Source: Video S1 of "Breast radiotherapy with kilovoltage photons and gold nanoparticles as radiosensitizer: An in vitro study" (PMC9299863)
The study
The authors treat cultured human breast cancer cells (MDA-MB-231) with commercial gold nanoparticles (AuroVist), irradiate them with kilovoltage or megavoltage X-rays and measure cell survival. Separately, they use several kinds of microscopy to study the nanoparticles in cells. The cells in this movie belong to the imaging part; no irradiation is described for them.

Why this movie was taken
It is the live-cell part of the imaging. Cells in a glass-bottom dish received 15 nm nanoparticles at 200 µg/mL (9.7 nM), and imaging began immediately afterwards. The NanoLive holotomographic microscope measures refractive index without any stain; the picture is greyscale. The paper says gold nanoparticles are displayed as white structures, and that those in the culture medium cannot be detected. Single panel. Images were acquired every 30 s for 16 h; the movie may not include every time point. No clock or scale bar is visible in the frames supplied. The related still figure shows single optical planes 200 nm thick; whether the movie does too is not stated.

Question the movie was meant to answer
Do the nanoparticles enter living cells, where are they found over time, and how do they and the cells behave?

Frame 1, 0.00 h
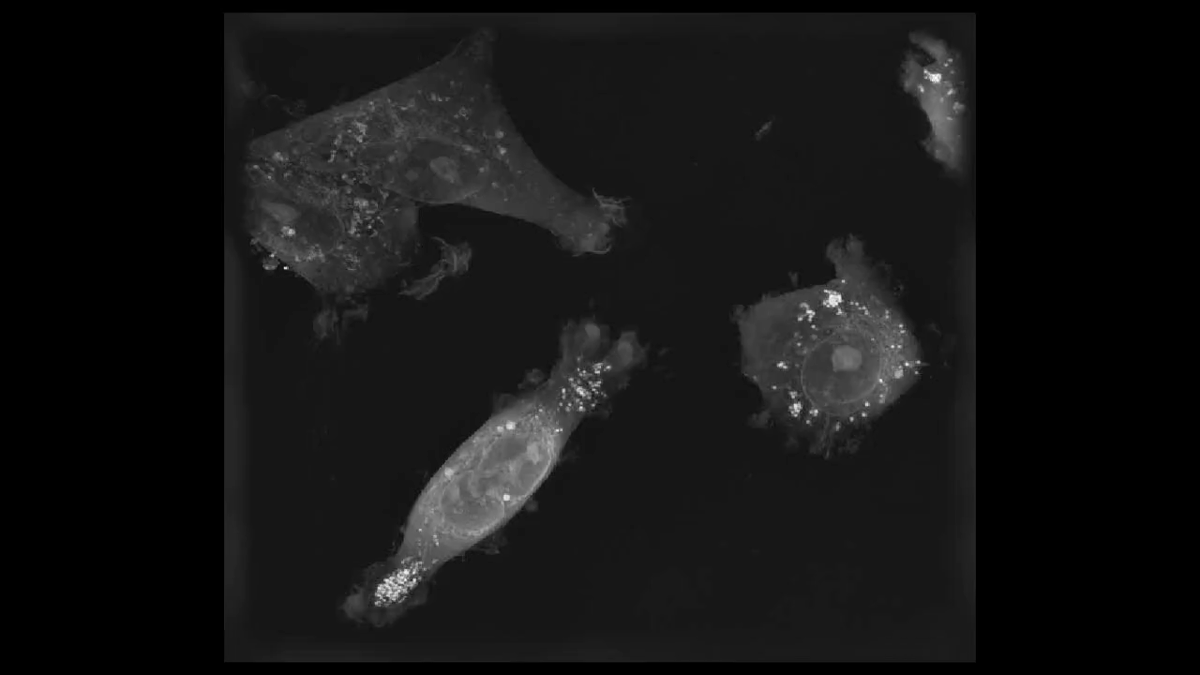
These are MDA-MB-231 cells, a motile, mesenchymal-like breast cancer line, with refractive index supplying the contrast, so dense structures stand out without stain. The cells are spread and apparently intact: nuclei have smooth outlines and dense nucleoli, and fine threads and granules in the cytoplasm are probably mitochondria and vesicles. Thin, ragged ruffles and fibres fringe their edges, as expected of cells that remodel actin to crawl and sample medium. Two flattened cells adjoin or overlap, a spindle-shaped cell appears to hold two nuclei or one deeply lobed nucleus, and a rounder cell lies apart.

The experiment asks whether 15 nm gold enters such cells and where it goes. In other cells, particles this small are typically taken up by endocytosis and concentrated in endosomes and lysosomes, usually over hours; only such packed clusters should become visible here, since dispersed gold is not.

Yet brilliant granules already fill both ends of the spindle cell and surround the nucleus of the rounder one, while the flattened pair has few. Because gold has only just been added, many are probably lipid droplets or other dense organelles, although very early uptake or surface-bound aggregates cannot be excluded. This is the baseline: brightness alone does not identify gold, so later gains matter most.

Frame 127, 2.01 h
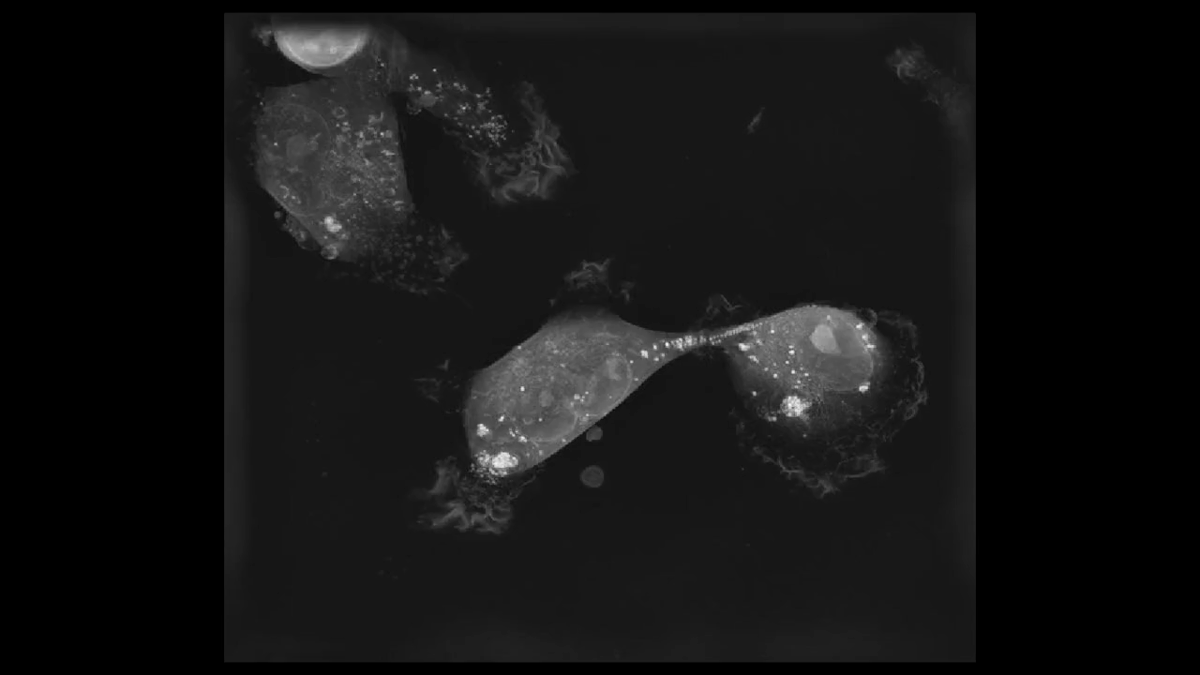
The cells are crawling vigorously, and their granules are being rearranged rather than clearly multiplying. The spindle cell spreads a ruffled lamella toward its rounder neighbour, most likely by actin polymerization, and granules scatter into it. Its tail then pulls in, mostly between 1.00 and 1.34 h, probably through actomyosin contraction and adhesion release, packing rear granules into a dense clump. By 2.01 h its front has narrowed into a granule-lined strand reaching the neighbour, while ruffles reappear at the old rear, perhaps the start of a polarity reversal. Whether the strand joins the two cytoplasms is unresolved.

The rounder cell withdraws its first lamella and builds a broad one on another side; its scattered granules gather beside the nucleus, as dynein-driven endolysosomes often do.

Such clustering brightens existing granules, so gold uptake is possible but not shown. The flattened pair separates, touches again and parts, so motility continues two hours after exposure.

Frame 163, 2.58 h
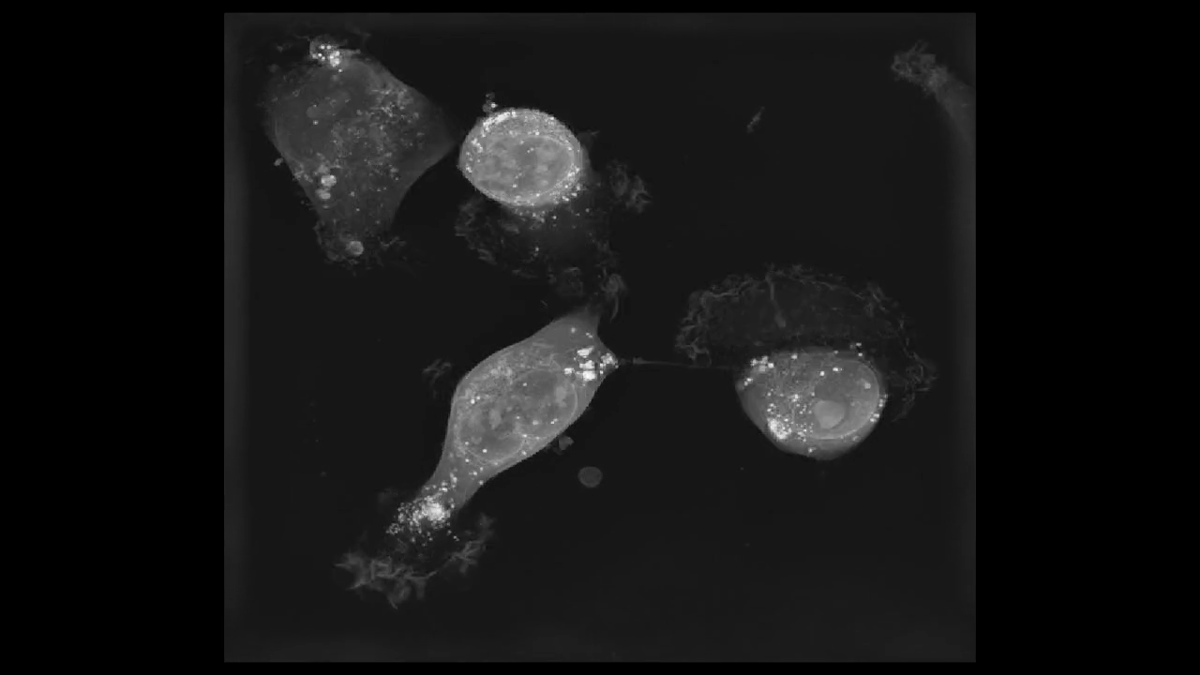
The spindle cell shifts most of its activity to its old rear. Granules stream toward a ruffling front there, while the strand slides free along the rounder cell's edge and then collapses between 2.39 and 2.48 h. Its granules pack at the spindle cell's near end, where a small ruffling shoulder persists, and only a thin thread remains, probably a retraction fibre. This recoil suggests the strand was the spindle cell's own tensed process, not an open bridge, though brief exchange cannot be excluded.

The rounder cell also repolarizes, losing one lamella as a broad one spreads on the opposite side. A cell beside the flattened one pulls its nucleus forward into its granule-rich lamella, detaches its rear and becomes compact. Its visible nuclear outline and nucleoli argue against mitotic rounding. Such movement probably relies on actomyosin contraction.

Its many bright perinuclear granules may reflect compaction. A bright clump appears at the flattened cell's margin near the departing rear, but its owner is unclear. Gold uptake remains unproven.

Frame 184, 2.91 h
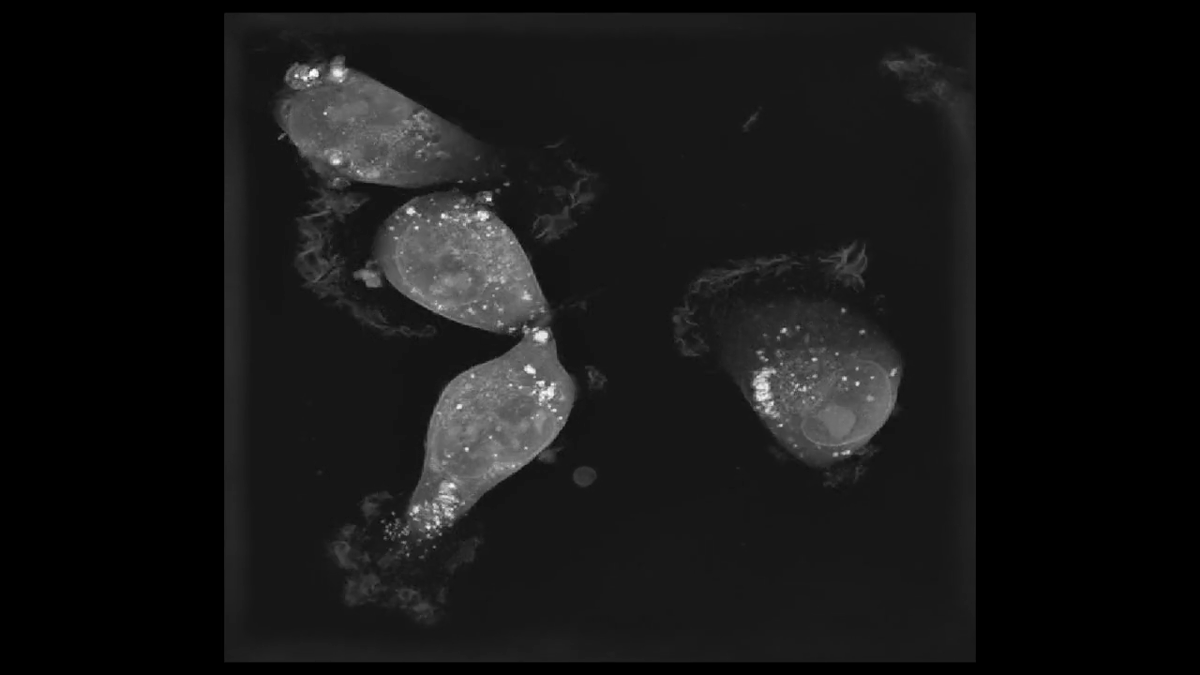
The compact cell relaxes and repolarizes, weakening the case that its earlier brightness meant gold uptake. As it slides toward the spindle cell and spreads, its crowded perinuclear granules separate and its body dims, as expected when the same contents occupy a thinner cell. Its ruffles shift to another side, probably as actin assembly is redirected.

The flattened neighbour releases its lower corner, mostly after 2.80 h, and narrows into a wedge. Its nucleus becomes clearer as the body probably thickens through actomyosin contraction, and ruffles appear beyond its new tip.

The spindle cell keeps ruffling at its old rear while the other end sends granules into a tapered tip touching the compact cell, so both ends stay active. By 2.91 h that tip shortens and its granules pack into a bright clump. Contact is clear, but granule transfer is not.

The rounder cell's cytoplasm and granules advance into its lamella, while others cluster along one side. Motility persists; net gold accumulation remains unproven.

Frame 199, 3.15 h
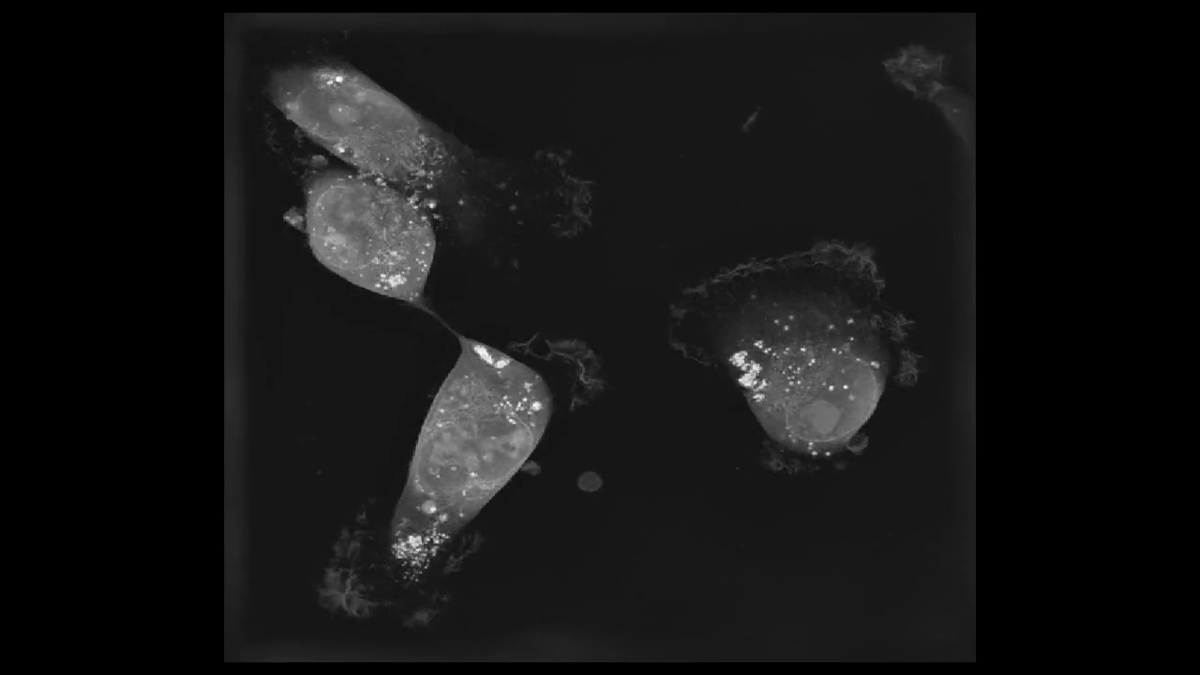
The compact cell crawls away from the spindle cell, drawing their contact into a thin tether. Its body advances where its ruffles had been, and those ruffles fade by about 3.07 h, as expected when actin-driven protrusion leads and contractility pulls the body after it. The tether thins from 3.02 h and lengthens most by 3.15 h. It probably reflects lingering adhesion or a pulled-out membrane tube. Bright granules stay packed on both sides and none is resolved inside it, so transfer remains unsupported.

The spindle cell bunches granules at the tether's base and opens new ruffles on the adjacent shoulder by 3.12 h, while its opposite end still ruffles; competing fronts probably explain its limited travel.

The uppermost cell extends a thin lamella, and granules enter it. Bright granules from its protruding rear bulges now lie within its outline, suggesting those bulges were its own, though engulfed debris remains possible.

The rounder cell keeps its lamella while its side granules tighten into a clump: redistribution again, not demonstrable gold uptake.

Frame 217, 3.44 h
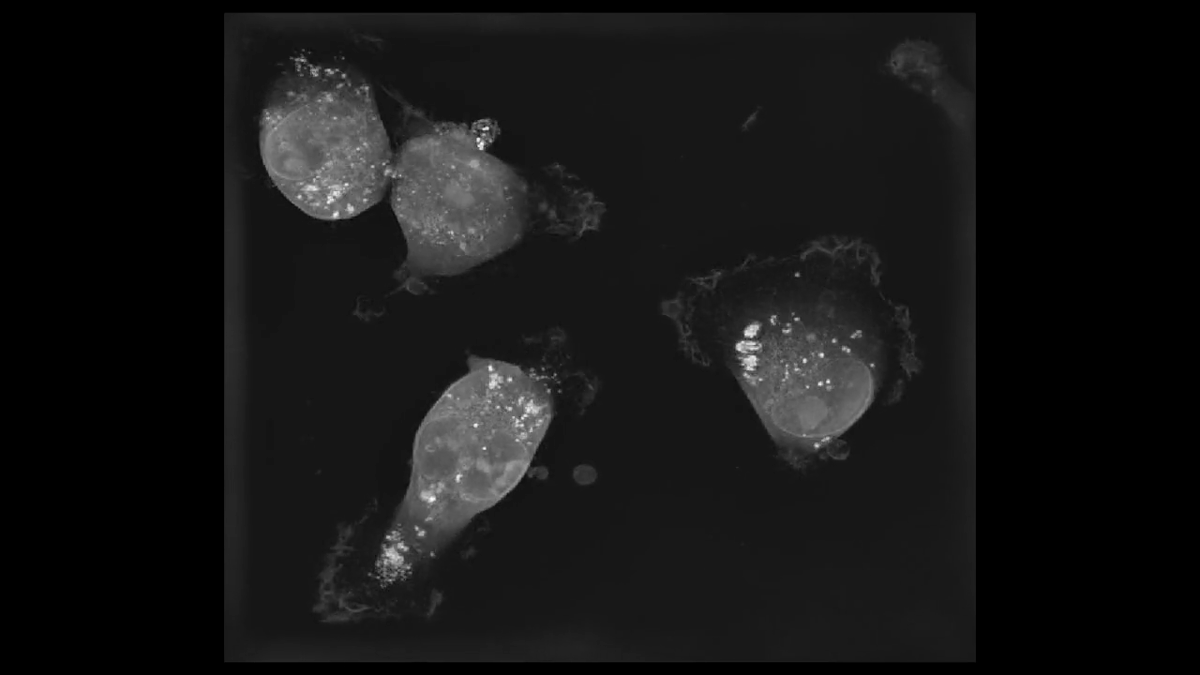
The uppermost cell translocates by leading with its lamella and then pulling in its tail. From 3.15 to 3.39 h its lamella widens and its nucleus and granules advance; by 3.44 h its rear has abruptly detached, its nucleus has lurched forward and its body is compact. Thin fibres trail behind, probably retraction fibres, and a granule-filled bulge sits on its old rear side. Slow protrusion followed by sudden recoil fits contractile tension overcoming rear adhesion. A dark, low-index vacuole appears in its lamella from about 3.25 h and could be a macropinosome, one possible way in for gold.

The compact cell pushes the opposite way, spreading a thin extension beside this neighbour. Granules occupy it from about 3.30 h, although some along the contact could belong to either cell. Its tether thins, still spans the gap at 3.28 h and is broken by 3.31 h, leaving a short point on the spindle cell, whose packed granules there later disperse. No granule is seen crossing.

The rounder cell keeps its lamella and side clump. Rapid packing and scattering still explain the brightness changes without demonstrating gold uptake.

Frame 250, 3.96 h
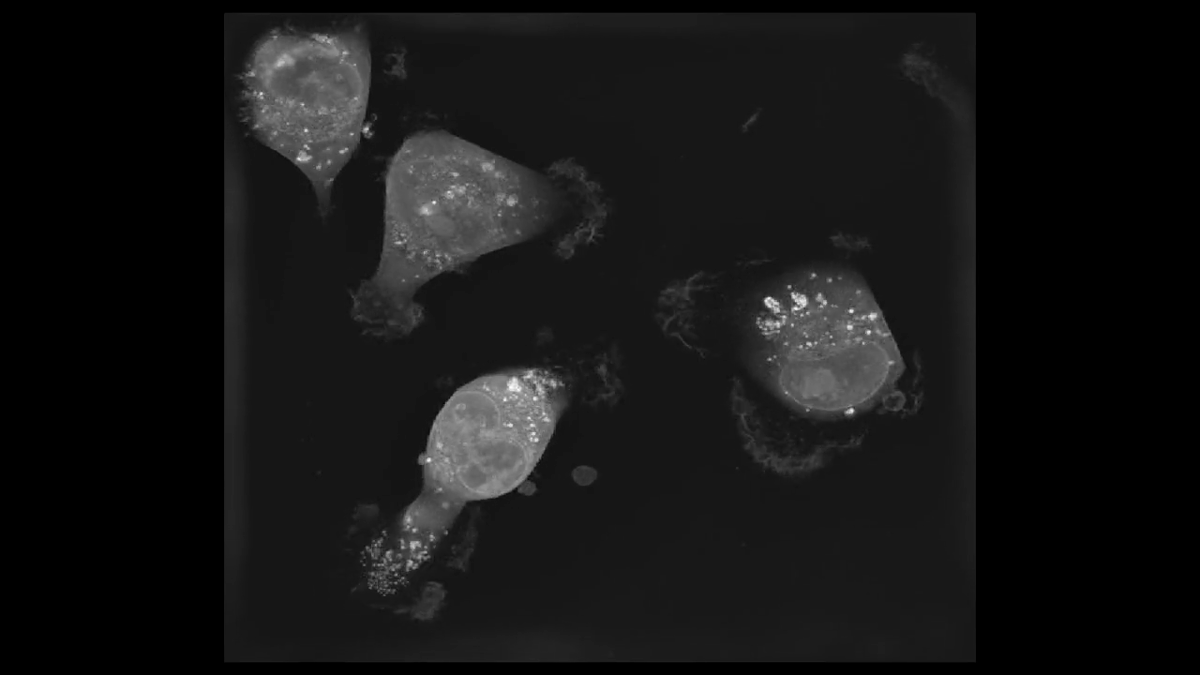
The touching upper cells separate as each spreads in its own direction. The formerly compact cell, now the uppermost, moves its nucleus and body away; contact is lost between 3.61 and 3.69 h, and its rear draws out into a narrow, granule-containing tail. The tip holds its place until about 3.88 h, then shortens by 3.96 h, fitting a lingering adhesion resisting contractility, although brief ruffles there suggest weak protrusion too.

The cell that had translocated now flattens into a triangle and builds ruffles on two opposing arms, probably by actin assembly; the arm toward the spindle cell grows most. The granule-filled bulge disappears by 3.53 h as larger granules appear inside this cell, suggesting retraction into its owner, though loss or engulfment remains possible.

The spindle cell's neck narrows. It shows two rounded nuclear outlines, where one oval outline was seen at about 3.3 h, so two nuclei or one deeply cleft nucleus both fit. A bright bead appears on its outer margin by about 3.9 h, as a bulge or attached particle. The rounder cell's side clump loosens, then regroups beside its nucleus while ruffles open on its former rear. These granule-rich clusters could include gold-loaded endolysosomes, but redistribution still cannot be separated from uptake.

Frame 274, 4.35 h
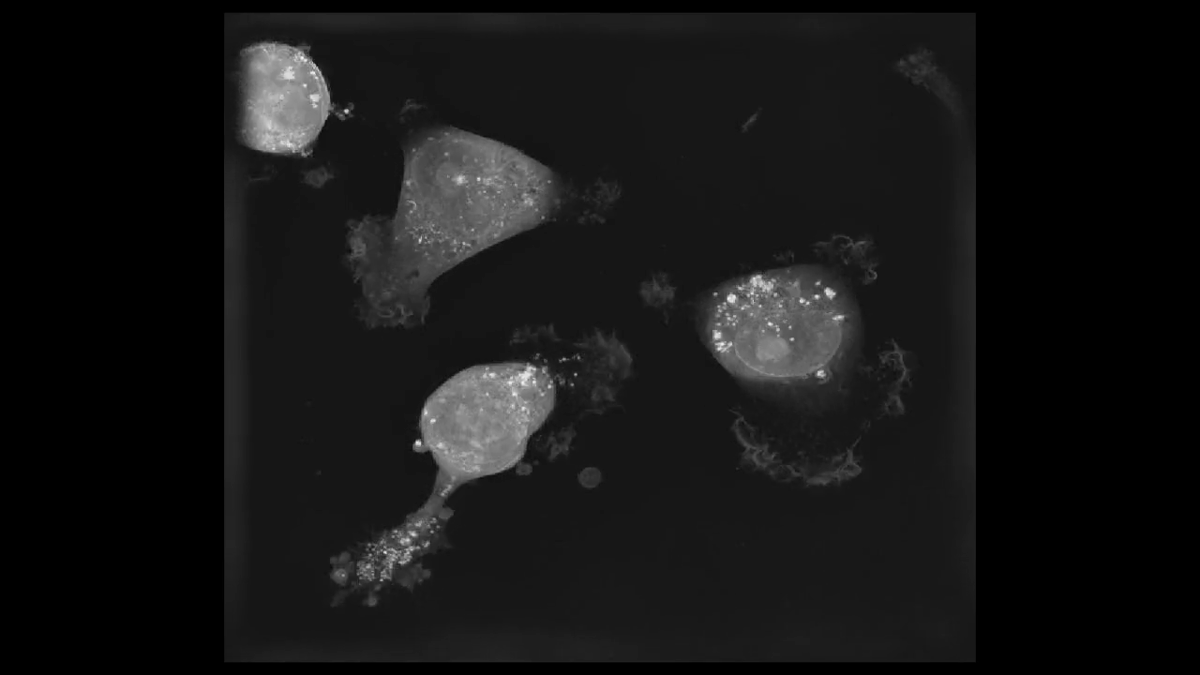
The triangular cell changes tension and adhesion within minutes: by 4.09 h it has pulled into a compact, brighter body, leaving a short tail and fine retraction fibres on its arm toward the spindle cell. It re-spreads and dims by 4.22 h, then broadens that arm into a ruffled lamella while its opposite ruffles shrink. Actomyosin contraction followed by renewed actin-driven spreading probably explains this reversible brightening, which again needs no gold uptake.

The uppermost cell retracts its tail by 4.03 h, then draws into a smooth, bright dome, partly outside the field. Rounding for mitosis is possible, but no condensed chromosomes are resolved.

The spindle cell's neck thins to a stalk, and its granule-packed end becomes knobbly but stays attached; granules also enter the enlarging opposite lamella. The rounder cell releases its straight side after about 4.16 h and shifts inward. Its clumps beside the nucleus repeatedly merge and disperse, so net uptake remains unproven.

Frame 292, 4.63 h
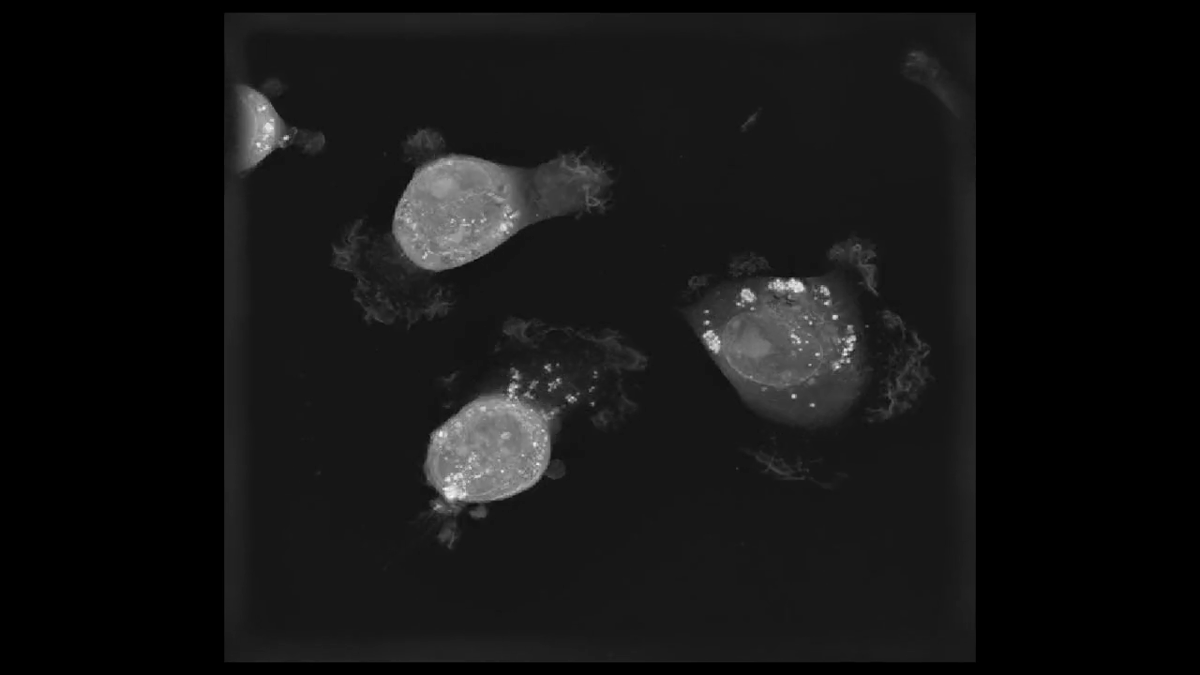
The spindle cell now recovers its granule-packed end. The end condenses as the stalk shortens through 4.54 h, is drawn against the body by 4.59 h and by 4.63 h is a dense clump at the body's edge, with thin retraction fibres outside. Slow shortening then rapid recoil again suggests actomyosin contraction overcoming adhesion. Granules also spread into the opposite lamella, probably along microtubules, and that side is now the larger active front.

The triangular cell withdraws its broad arm by 4.44 h and grows brighter and more compact, yet ruffles persist beyond its thick body and its opposite arm widens: contraction and actin-driven protrusion operate together.

The uppermost cell, still leaving the field, develops a point and a small lobe by 4.63 h. This renewed polarity weakens the mitotic-rounding idea.

The rounder cell fills its lower lamella as ruffling there fades and strengthens to one side. Its granules gather into several peripheral clusters, compatible with gold-loaded endolysosomes, but clustering alone could produce this brightness.

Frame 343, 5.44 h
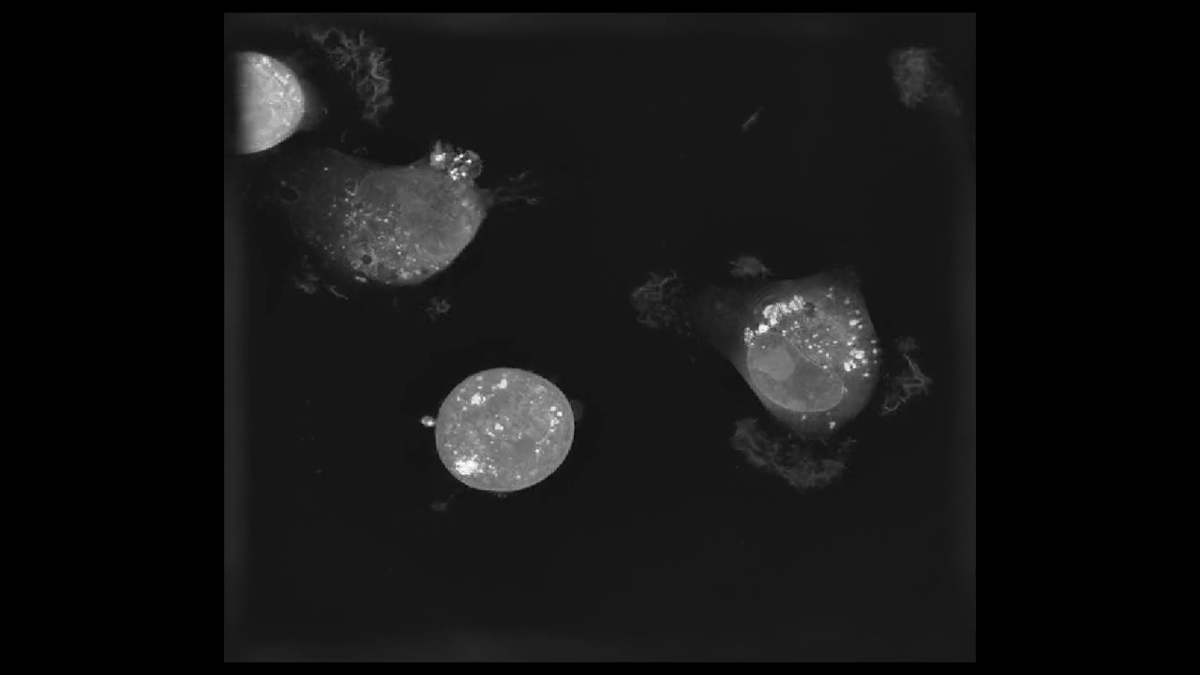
The spindle cell abandons migration and rounds up. It first sends granules back into its old rear, so both ends are occupied at 4.90 h, then draws in both by 5.03 h and stays a smooth disc through 5.44 h. Cortical actomyosin tension with adhesion loss probably drives this. Sustained rounding without a clear nuclear outline makes mitosis plausible, but no chromosomes are resolved. The bright bead stays on the disc's margin.

The triangular cell instead polarizes toward the uppermost cell: ruffles lead, granules follow, and its trailing arm tapers and retracts by 5.44 h, leaving fibres. From about 4.84 h dark, low-index vacuoles form and vanish within minutes just behind its ruffles, several at once by 5.10 h, when a ruffle also curls into a ring. This is what macropinocytosis would look like, and it would carry medium, and any gold in it, into the cell. A granule-filled bulge reappears on its margin at 4.90 h and persists, as bleb or attached debris.

The uppermost cell flattens, then re-forms a dome by 5.32 h, further weakening mitosis there. The rounder cell extends a new arm while its clusters regroup beside the nucleus, compatible with gold-loaded endolysosomes but still explicable by redistribution.

